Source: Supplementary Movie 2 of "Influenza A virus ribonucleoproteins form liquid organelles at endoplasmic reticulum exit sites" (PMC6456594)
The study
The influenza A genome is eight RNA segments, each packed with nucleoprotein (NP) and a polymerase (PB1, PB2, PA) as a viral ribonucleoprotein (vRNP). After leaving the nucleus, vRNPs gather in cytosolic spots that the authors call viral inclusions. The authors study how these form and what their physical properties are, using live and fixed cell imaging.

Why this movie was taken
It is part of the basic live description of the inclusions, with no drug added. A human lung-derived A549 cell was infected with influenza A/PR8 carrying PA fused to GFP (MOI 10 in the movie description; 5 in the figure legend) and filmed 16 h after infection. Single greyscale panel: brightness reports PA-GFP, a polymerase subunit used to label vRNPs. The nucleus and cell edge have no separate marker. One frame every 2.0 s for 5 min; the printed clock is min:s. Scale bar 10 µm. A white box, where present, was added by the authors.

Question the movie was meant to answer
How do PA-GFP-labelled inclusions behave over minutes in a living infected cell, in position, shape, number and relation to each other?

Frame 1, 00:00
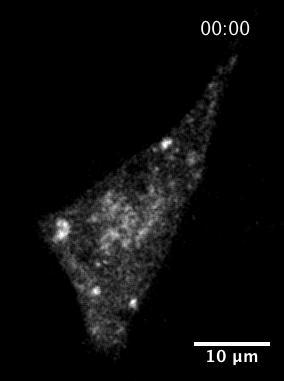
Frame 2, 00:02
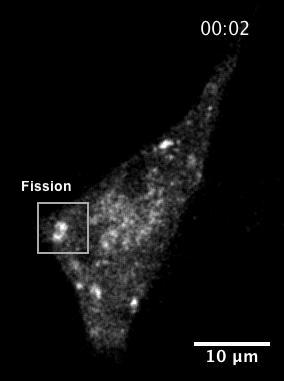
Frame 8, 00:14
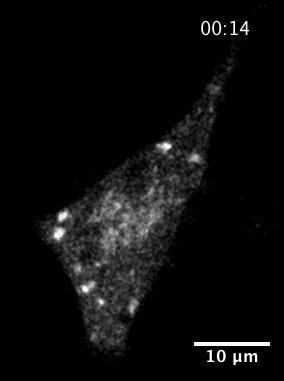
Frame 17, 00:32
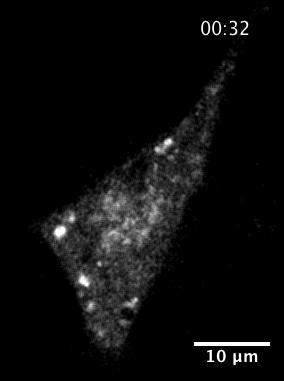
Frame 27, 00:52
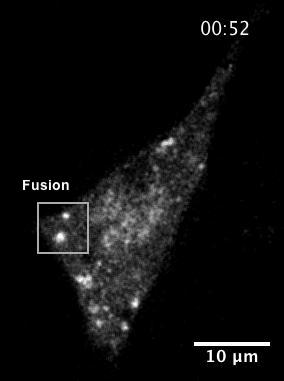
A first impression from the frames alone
Hook, arch and C shapes with a dimmer centre recur in three different inclusions. Seen: the corner body at 00:00 has a dimmer interior, and its upper lobe is hook-shaped at 00:08. The lower-border body forms an arch at 00:08 and again at 00:50. The body near the long process ends C-shaped. Established: surface tension alone rounds a simple drop and does not hold open curves. Inference: some inclusions may wrap or wet a PA-GFP-poor core of about 0.5-1 µm, such as a vesicle, ER element or endosome, and 'lobes' may be the two arms of such a coat. The notes treat the final C as a one-off. The features are near the resolution limit, so chance contact of two or three spots remains a serious alternative.

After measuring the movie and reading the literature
Flu inclusion "C" shapes are mostly brief deformations
In one infected cell, hook, arch and C outlines of influenza genome clusters are really in the images but were followed for at most three frames at a time, and they look more like clusters joining, splitting or bending than coats around a hidden compartment, although no membrane marker was available to test that.

Not tested: what causes the shapes. The movie has one label and one plane, Movie 17 (ER) was viewed but not measured, and no blind comparison with fusion and fission times was made.

Seen: in this one cell, PA-GFP inclusions of about 1-2 µm sometimes look like a C, hook or arch. The corner body is a C at 00:00 and S-like at 00:02; the lower-border body is an arch at 00:50; the body near the process has a notch at 04:58 and, weaker, at 05:00. Frames 1, 2, 26 and 150 exceed a noisy solid ellipse (P 0.001-0.006, frames chosen after looking); frame 151 does not. The 00:08 arch is weak.

Counted over four bodies, 42 of 628 body-frames have a dip above 0.1. Solid ellipses give 3.6-14.6%, depending on assumed brightness, so the rate of mild dips is unremarkable. Dips above 0.2 (13 of 628) exceed the two brighter nulls but not the dimmest. What clearly exceeds every ellipse null is a non-convex outline: 51 of 628, against at most 0.1%. Of the 42 dip frames, 28 are non-convex, against 23 of the other 586. Runs are short, 20 of 30 lasting one frame and none more than three, though those at frames 1-2 and 150-151 are cut by the movie's ends.

My reading, an inference at about 65%, is contact, splitting, fusion or bending of lobes. In the corner body the four deepest dips fall at such moments. Against it, 7 of that body's 12 dip frames do not, 14 of all 42 are convex, and dips carry over to the next frame more often than chance (12/40).

A core of 0.5-1 µm is less likely, about 7%. Simulated planar coats score much higher, the frame-1 dip is gone by frame 3, and a genuine void in the same cell is far darker. But a modelled closed shell with a 0.7-0.8 µm core would give dips like those of frames 1 and 150, and smaller vesicles, seen by EM, are invisible here.

Other movies help little. Movie 4 shows clear curved shapes; Movie 23 is noisy. Nocodazole shows few dips, but so does untreated Movie 1 at the same object size.

The source paper prints the corner event as fission in Fig. 2d and describes deformation then rounding. PMC10607852 explains irregular shapes in the same way. Verdict: shapes partly confirmed and already shown; the coat interpretation is not supported, and not excluded.

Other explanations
1. Coat or wetting film around a PA-GFP-poor core of 0.5-1 µm: about 7%. For: f1, f2, f26 and f150 each beat the solid-ellipse null; deep dips exceed the two brighter nulls; a modelled closed shell (1.7 µm sphere, assumed Gaussian PSF) gives dip 0.21-0.29 for a 0.7-0.8 µm core, matching f150 and nearly f1; the paper's EM shows vesicles in inclusions, one ringed by NP label (Fig. 4e). Against: in f1-3 the dip is gone within two frames; no run exceeds three frames; planar C-coats would score far higher. A real void in the same cell is obvious, 3-14 grey levels in cytosol of about 50, while dim centres stay 34-126 above local background (24 frames); out-of-focus inclusion light could fill a true core, so that last point is only suggestive. Cores of 0.5 µm or less give dip ≤0.05 in the model and are untestable here.

2. Noise on solid blobs: about 15%. It can explain the dip rate at low amplitude, not the 51 non-convex frames or the carry-over.

3. Bending by motors or ER tubules: contained within the best explanation; cannot be separated without markers.

4. Inclusion on the rim of the visible void: not at any of the three named bodies; spots elsewhere do sit on its edge.

5. Something else or unresolved: about 13%.

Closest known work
Nearest: PMC6456594 (opened, source): shows the same corner event as fission. PMC10607852 (opened in passages): says inclusions become irregular through interaction with microtubules and ER and through fusion and fission, the same explanation as here. Left as new: only a count of dim centres and non-convex outlines in one cell, with simulated nulls; no new phenomenon.
PMC10695400 (opened in passages): fixed electron tomography, single-membrane vesicles clustered around a double-membrane structure inside inclusions; no live C shapes.
PMC10154025 (opened in passages): liquid inclusions fuse and relax towards a sphere.
PMC5680169 (opened in passages): vRNP-bearing irregularly coated vesicles; only 10% were ≥200 nm in wild-type infection, too small for the dim centres here.
PMC10203268 (not opened, search abstract only): condensates wetting membranes in vitro, including hollow ones.

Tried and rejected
- Closed-ring (basin-filling) test: no basin above 0.1 in any of the four bodies, so open shapes, not rings.
- First dip script returned no output; rewritten.
- Persistence over all detections was 42/73, but includes objects outside the four bodies; within them 12/40.
- Two-colour test, Movie 1: dim spots match (11 of 12 correlations 0.78-0.97, one -0.01), which alone would favour real interior structure. But displayed channels fluctuate together (0.76 in inclusions, 0.35 in nucleus), so codec, display coupling or bleed-through is not excluded; it is not used either way.
- Nocodazole as a control: rejected as evidence. Among 40-100 px objects dip >0.1 is 1.1% in Movie 5, but untreated Movie 1 is also low (1.6%), against 6.9% in the main movie.
- Caption text contaminated Movies 4 and 5; some remains in Movie 4.
- Not run: quantitative ER test in Movie 17; blind fusion/fission timing test in the other three bodies; amplitude-matched null. No calls remain.

